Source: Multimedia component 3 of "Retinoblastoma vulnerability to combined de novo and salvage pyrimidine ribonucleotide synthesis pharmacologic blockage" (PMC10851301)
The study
The authors treat cultured human retinoblastoma cell lines with brequinar (BQ), an inhibitor of the de novo pyrimidine synthesis enzyme DHODH, and dipyridamole (DP), a nucleoside transport inhibitor that blocks uridine uptake (salvage pathway), alone or together, and follow the cells.

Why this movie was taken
ARPE-19, an adherent human retinal pigment epithelium line, serves as the normal-cell comparison. Here it receives 1 µM BQ + 1 µM DP; a separate movie shows the vehicle (DMSO) control. Single panel, greyscale phase contrast, IncuCyte S3, 10x; no fluorescence is visible. One image every 4 h; the printed clock runs from 0d 0h 0m to 6d 0h 0m. Imaging began about 40 min after compound addition. Scale bar 400 µm; printed field 1.75 x 1.29 mm. The black strip at the right and the clideo.com watermark are not part of the image.

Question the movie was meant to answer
How do the number, shape and condition of ARPE-19 cells behave over six days with both compounds present?

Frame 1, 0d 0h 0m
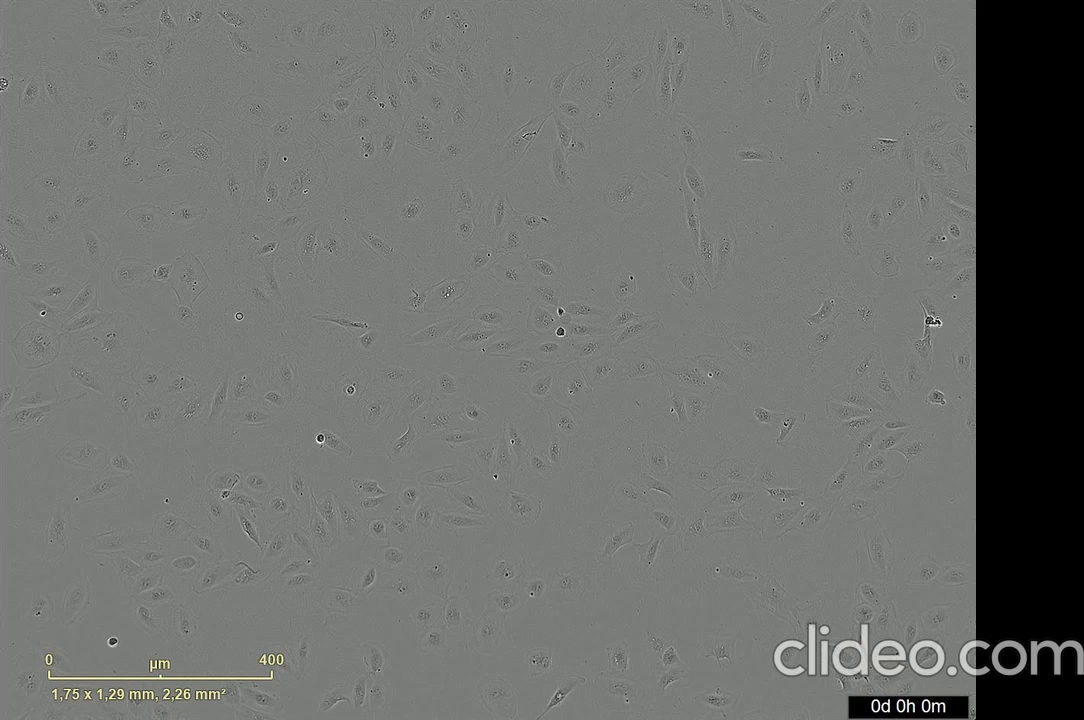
ARPE-19 cells are retinal pigment epithelial cells that grow attached to the plastic, divide until they meet, and then settle into a packed sheet. To divide, each cell must roughly double its RNA and DNA, so it needs a steady supply of UTP, CTP and the deoxynucleotides made from them. It can build UMP from scratch, a route that runs through DHODH in the inner mitochondrial membrane, or import uridine through equilibrative nucleoside transporters and phosphorylate it. Brequinar blocks the first route and dipyridamole the second, so the movie asks whether normal cells can still divide, or even survive, on what remains.

About 40 minutes into treatment, the population looks healthy and is well below confluence. Most cells are firmly spread, spindle-shaped to polygonal, with thin lamellae around a thicker, granular centre; they lie in loose groups separated by wide areas of bare substrate, leaving ample room to proliferate. Only a few are compact and refractile, and one frame cannot tell mitotic rounding from death or loose debris. The existing nucleotide pools have probably not yet run down far enough to alter cell shape, so this serves as the baseline for number and morphology.

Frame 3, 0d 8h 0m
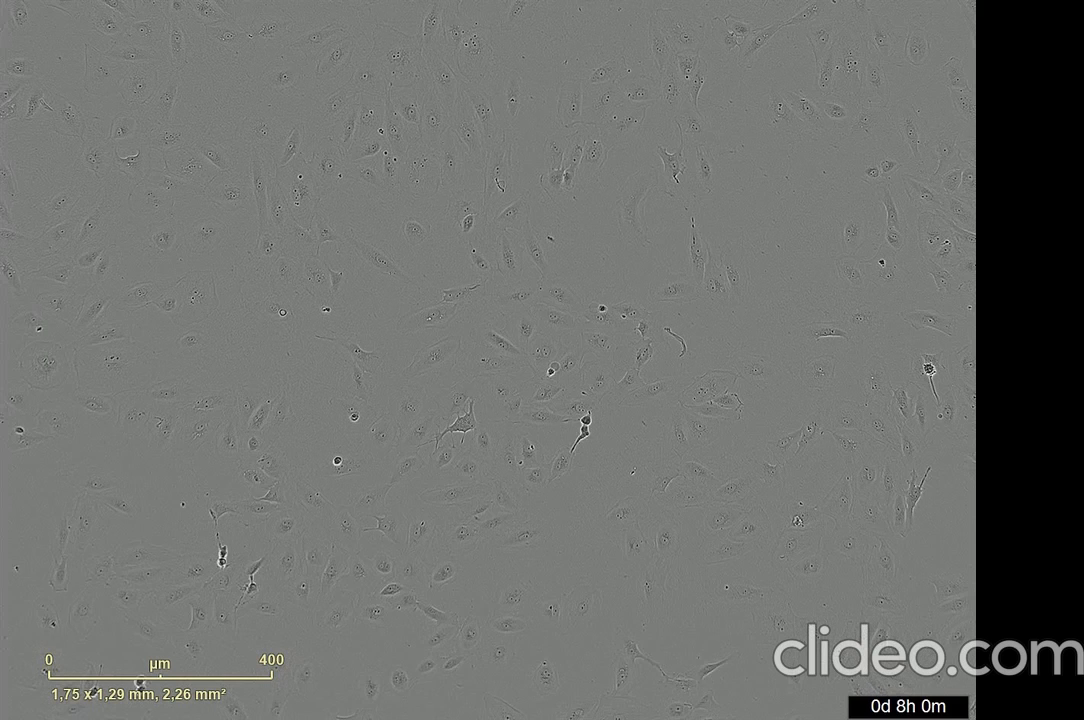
Most ARPE-19 cells stay attached and spread through the first eight hours, crawling and rearranging within their loose groups, with almost no change in number. A small minority behaves differently by 8 h: several cells have pulled in their lamellae, leaving spiky arms or thin tethers, and a few of these have bright, beaded bodies. These are probably cells losing adhesion or starting to die, but strong contraction during migration could look similar. The vehicle culture holds at least as many bright bodies at this time, so they cannot be assigned to the drugs.

Some compact round bodies present at the start persist at 4 and 8 h, too long for mitotic rounding, so those are more likely dead cells or debris.

In many spread cells the nuclear granules now appear as one or a few distinct dark dots, probably nucleoli. Vehicle cells show such dots nearly as often, so flatter spreading explains them better than nucleotide stress. In other work brequinar alone disturbed nucleoli of glioblastoma cells but not of ARPE cells (PMC7707548).

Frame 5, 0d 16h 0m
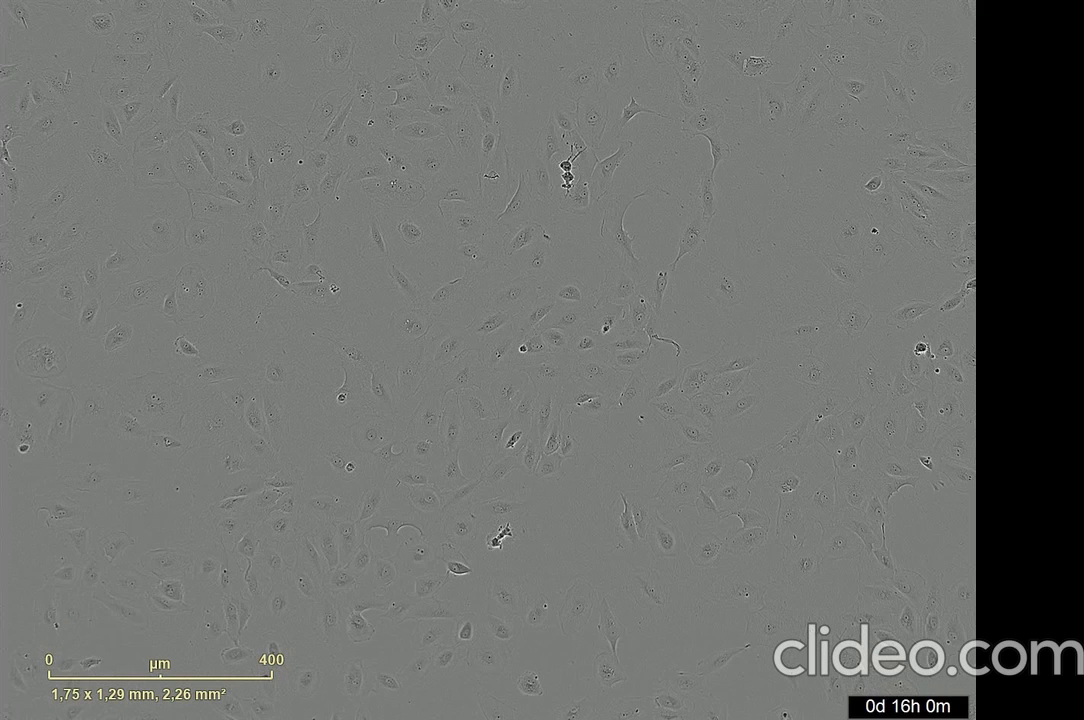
ARPE-19 cells remain overwhelmingly attached and motile at 16 h, so the combined treatment has caused neither widespread detachment nor depletion. The cells keep changing neighbours and polarity: some stretch into long spindles bordering open substrate, while others stay broad and flat. This tells us that adhesion and the actin machinery still work, and remaining pyrimidine pools probably still cover maintenance.

Losses are scattered. The strongly contracted cells seen at 8 h no longer have that shape by 12 h, apart from the tethered one on the right, which is a compact body at 16 h and probably dying. Since the others left no clear remnants, some may have respread, which weakens the earlier death reading. Two new clusters of beaded fragments at 16 h do resemble apoptotic breakdown.

A bright rounded pair appears only at 12 h and could be a division, though 4 h sampling misses most mitoses. The population has grown by only about 13% since the start, whereas the vehicle field, begun at the same density, has grown by about half. Proliferation therefore already lags, as expected if dNTP supply limits S phase before it limits upkeep. Dark nucleolus-like dots persist without clear further change.

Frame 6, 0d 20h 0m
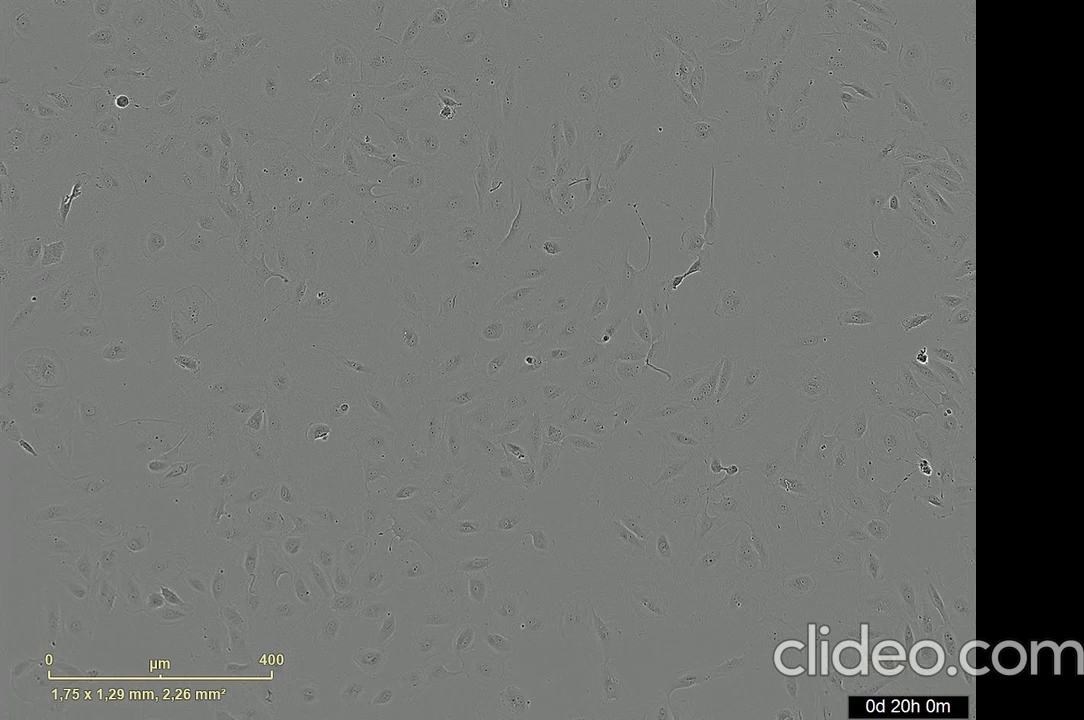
ARPE-19 cells continue to move and stay attached at 20 h, and their number creeps up, to roughly a fifth above the start, while much open substrate stays unfilled. Near the upper centre, one cell appears to have shifted away from the tip of its curved arm, leaving a long, beaded thread. This suggests a still-adherent tail stretched thin as the body moves on, with membrane tension probably making it bead; it need not mean death.

Cell loss remains sporadic. The two fragment clusters of 16 h have left their places, consistent with apoptotic debris washing off or loose material drifting, while the compact body on the right persists and another beaded body is prominent below it.

A few close pairs, including two contracted bodies joined by a thin bridge, could be daughters respreading or cells pulling in. No single division is shown, but the rising number means that some cells still complete S phase. The vehicle population has grown about three times as much, so the drugs appear to slow entry into or passage through replication rather than stop it at once.

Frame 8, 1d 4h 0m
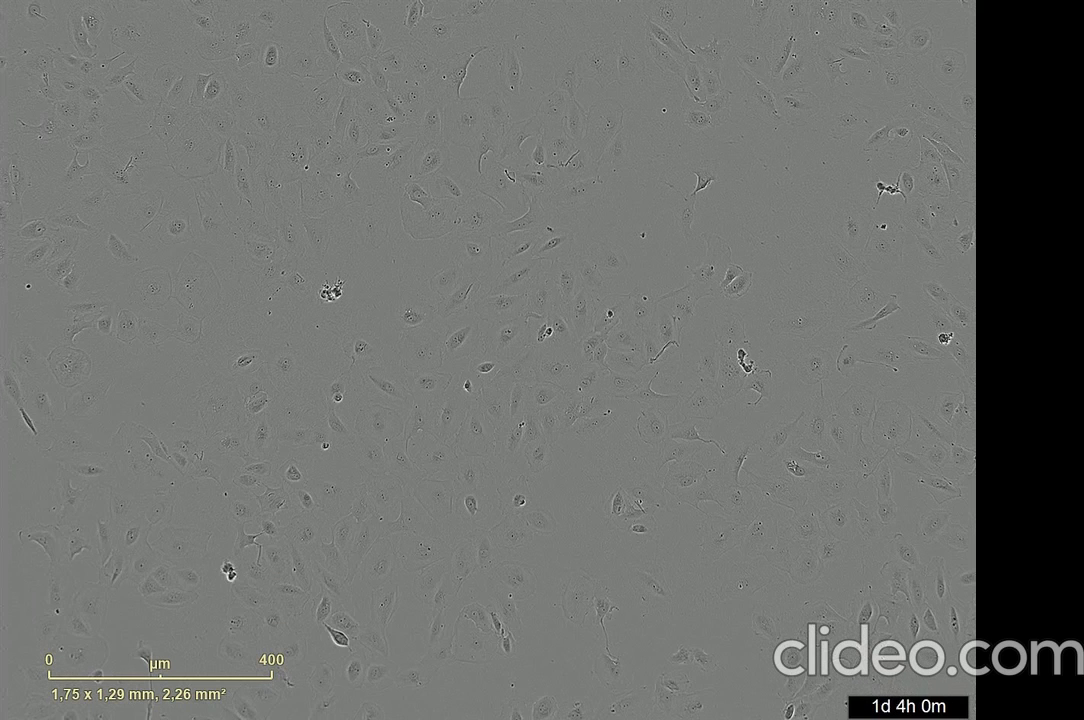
ARPE-19 cells are still mostly attached and migrating at 28 h, with scattered deaths but also births. At the lower edge of the large gap, right of centre, an isolated flat cell at 20 h has a thick, lens-shaped body at 24 h; two adjoining cells of similar size lie in its place at 28 h. With no other cell touching it at 24 h, these are very probably its daughters. The population is now about a quarter larger than at the start, so some cells still make enough dNTPs to finish S phase, or had already replicated; the vehicle population has doubled.

In the left-centre, a spread cell carrying a few bright granules at 20 and 24 h is replaced by a large cluster of beaded fragments, the clearest sign so far of a cell breaking up where it sat, probably by apoptosis. Below it, a bright granular cell seems to shrink to a small compact body over the same eight hours. Other fragment clusters appear elsewhere, but most 20 h ones have gone, so debris is turning over rather than accumulating.

The bridged pair of 20 h leaves no identifiable daughters. Several cells are very broad and flat; in other cells, dNTP shortage stalls S phase while growth continues, though free space could also produce this.

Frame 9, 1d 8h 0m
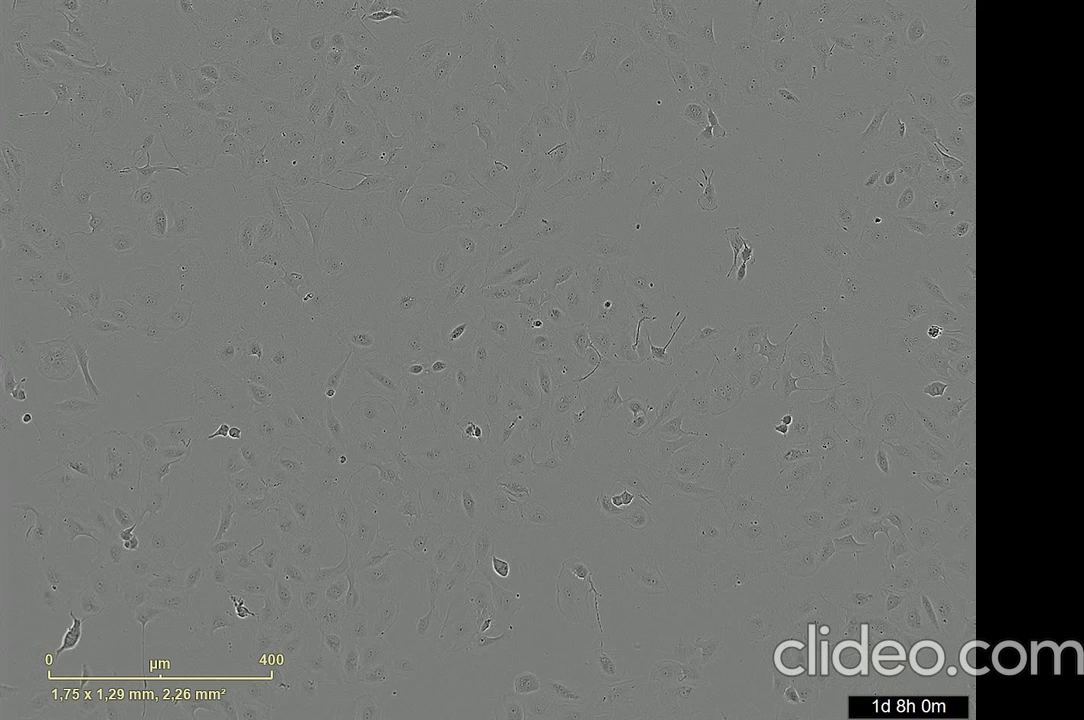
ARPE-19 cells still hold a mostly attached, moving population at 32 h, now about 40% larger than at the start, so births outpace losses although the vehicle population has more than doubled. The large fragment cluster in the left-centre has largely gone, leaving only a few small beads, so the remains of that presumed apoptosis probably washed off or were taken up by neighbours. RPE cells are known phagocytes, but no uptake is visible here.

Near the centre, two similar-sized compact oval cells now sit side by side, with a small speck between them, where a single spread cell lay at 28 h. They are a good candidate for new daughters, and the speck might be a midbody remnant, though two contracted cells could also have met. Such a division means that some cells had enough dNTPs to finish S phase, or had already replicated before treatment.

Other cells, especially right of centre, have contracted or carry long thin arms. In the lower centre, a cell body trails a longer beaded tail, probably through incomplete rear detachment during migration. Substrate between groups remains open.

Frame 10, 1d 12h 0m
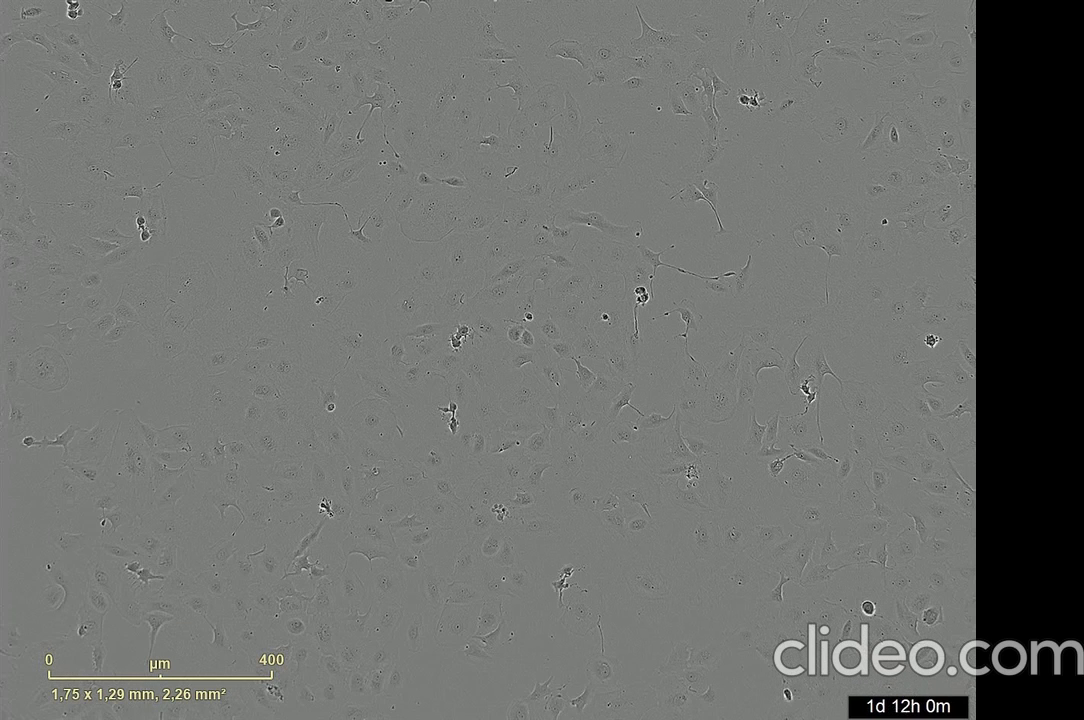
ARPE-19 cells enter a busier phase of scattered death at 36 h, while most of the population stays attached and spread. More beaded clusters and crumpled bodies are visible than at 32 h, especially through the central and right-hand groups. In the centre, one now lies where a condensed spindle cell sat four hours earlier, probably apoptotic blebbing and fragmentation. The lower-centre cell with the long beaded tail has become a jagged, fragmenting mass nearly in place, so my reading of that tail as migration now looks wrong: it was probably retraction before death.

Thin arms are also more common. They may mark lost adhesion, and dipyridamole can raise cAMP, which produces branched shapes in other cells.

The suspected daughters of 32 h cannot be traced. Where a bright, rounded cell lay lower down, two cells now adjoin, a plausible division. Open gaps persist, yet the population is still rising slowly, to a little over 40% above the start, so births continue to exceed these deaths.

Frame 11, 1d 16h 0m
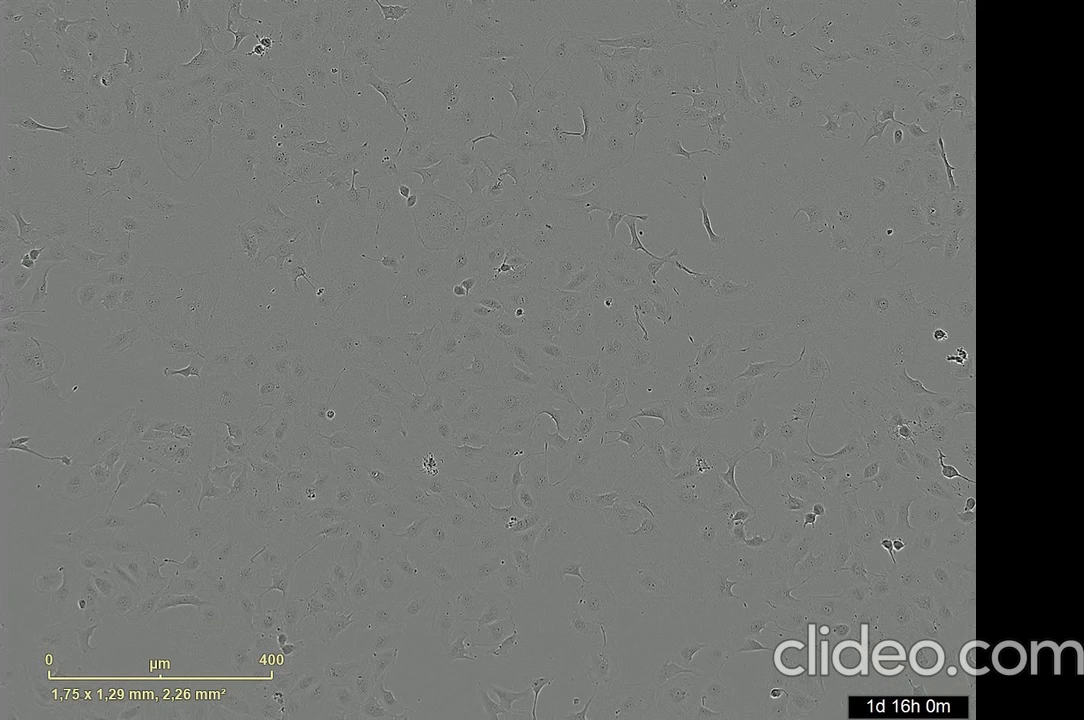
Scattered death continues at 40 h at the raised level of 36 h, but the ARPE-19 population remains mostly attached and there is no general collapse. The two central clusters and the jagged mass in the lower centre have left their places, and so has the fragmenting body right of centre; the beaded strand beneath it stays behind. A new fragment cluster lies somewhat below the centre, though it could be drifted remains, and the one to its right persists. Bright, rounded or fragmented bodies are nearly twice as many as in the vehicle field, so this loss probably belongs partly to the treatment.

The main change is in shape: cells with thin, branching arms now appear across the whole field, far more than in the vehicle culture. Right of centre, several meet in a chain, so long arms do not always mark a dying cell. Lost adhesion or dipyridamole-raised cAMP could produce them.

The paired ovals at 36 h may have respread as the flatter pair nearby, which would fit division; two new compact pairs are also candidate daughters or contracted neighbours. A granular cell left of centre stays roughly 100 µm wide, compatible with growth without division. Overall, number still rises, to about 50% above the start.

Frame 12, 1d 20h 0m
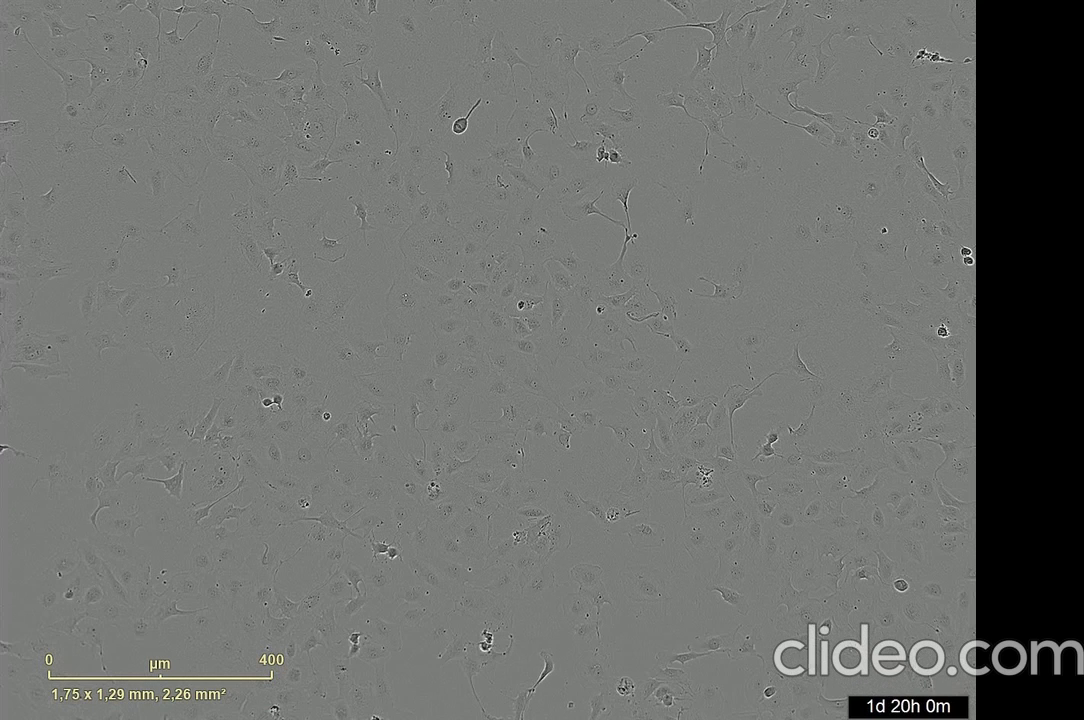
ARPE-19 cells now give better evidence that some can still divide at 44 h, while others keep dying among them. The two compact pairs seen at 40 h, left of and near the centre, no longer have that form; close to each former site lies a flatter, similar-sized pair, as expected of daughters respreading after mitosis. Identity across 4 h is not certain, but contracted neighbours now look less likely. A swollen oval cell on a single tail, upper centre, has a dark band across it, possibly a metaphase plate. If these are divisions, the pyrimidine block is incomplete, or residual dNTP pools still carry some cells through S phase.

Loss continues: new beaded clusters appear low in the field, and a clump of crumpled bodies upper right of centre, probably apoptotic. The fragment cluster further right persists. The thin-armed chain has rearranged into cells meeting at a junction, so those cells remain motile, and the very broad granular cell remains undivided. Substrate gaps stay open, but births still exceed losses: the population is about 60% larger than at the start, against roughly two and a half times for the vehicle.

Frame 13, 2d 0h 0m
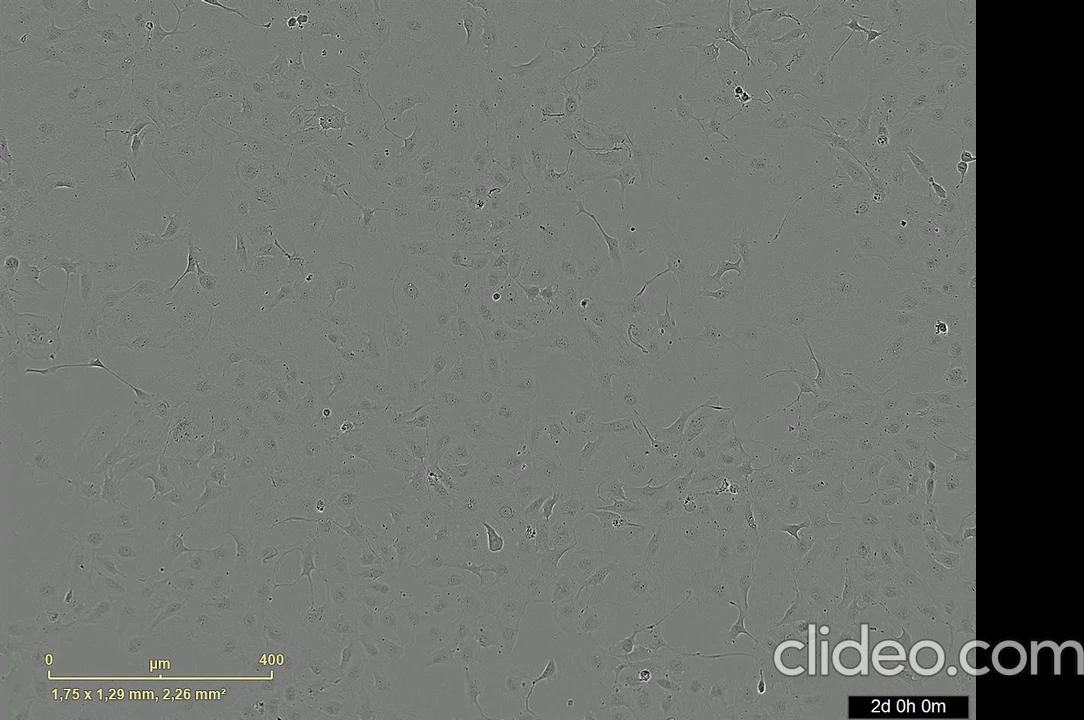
ARPE-19 cells at 48 h are about 70% more numerous than at the start, so the slow births of the second day have outrun scattered losses; over the same time the vehicle population has grown about 2.6-fold. Most cells stay attached and motile. Much of the debris seen at 44 h is gone, including the crumpled clump in the upper part of the field and several beaded clusters low down, while a few new clusters appear elsewhere. Loss of adhesion by remnants probably explains this better than recovery, although a contracted cell could respread.

The oval, tailed cell with the dark band has also gone, and I can find no clear daughter pair near its place, so it remains only a possible metaphase.

The cells joined at the central junction have separated, and a long spindle now lies nearby, so adhesion and contraction still work in the survivors. Thin-armed cells remain common, unlike in the vehicle. A broad granular cell right of centre stays large and undivided, compatible with stalled S phase or simply with spreading. After two days the gaps remain open, fitting restrained proliferation, well short of one doubling, more than acute toxicity.

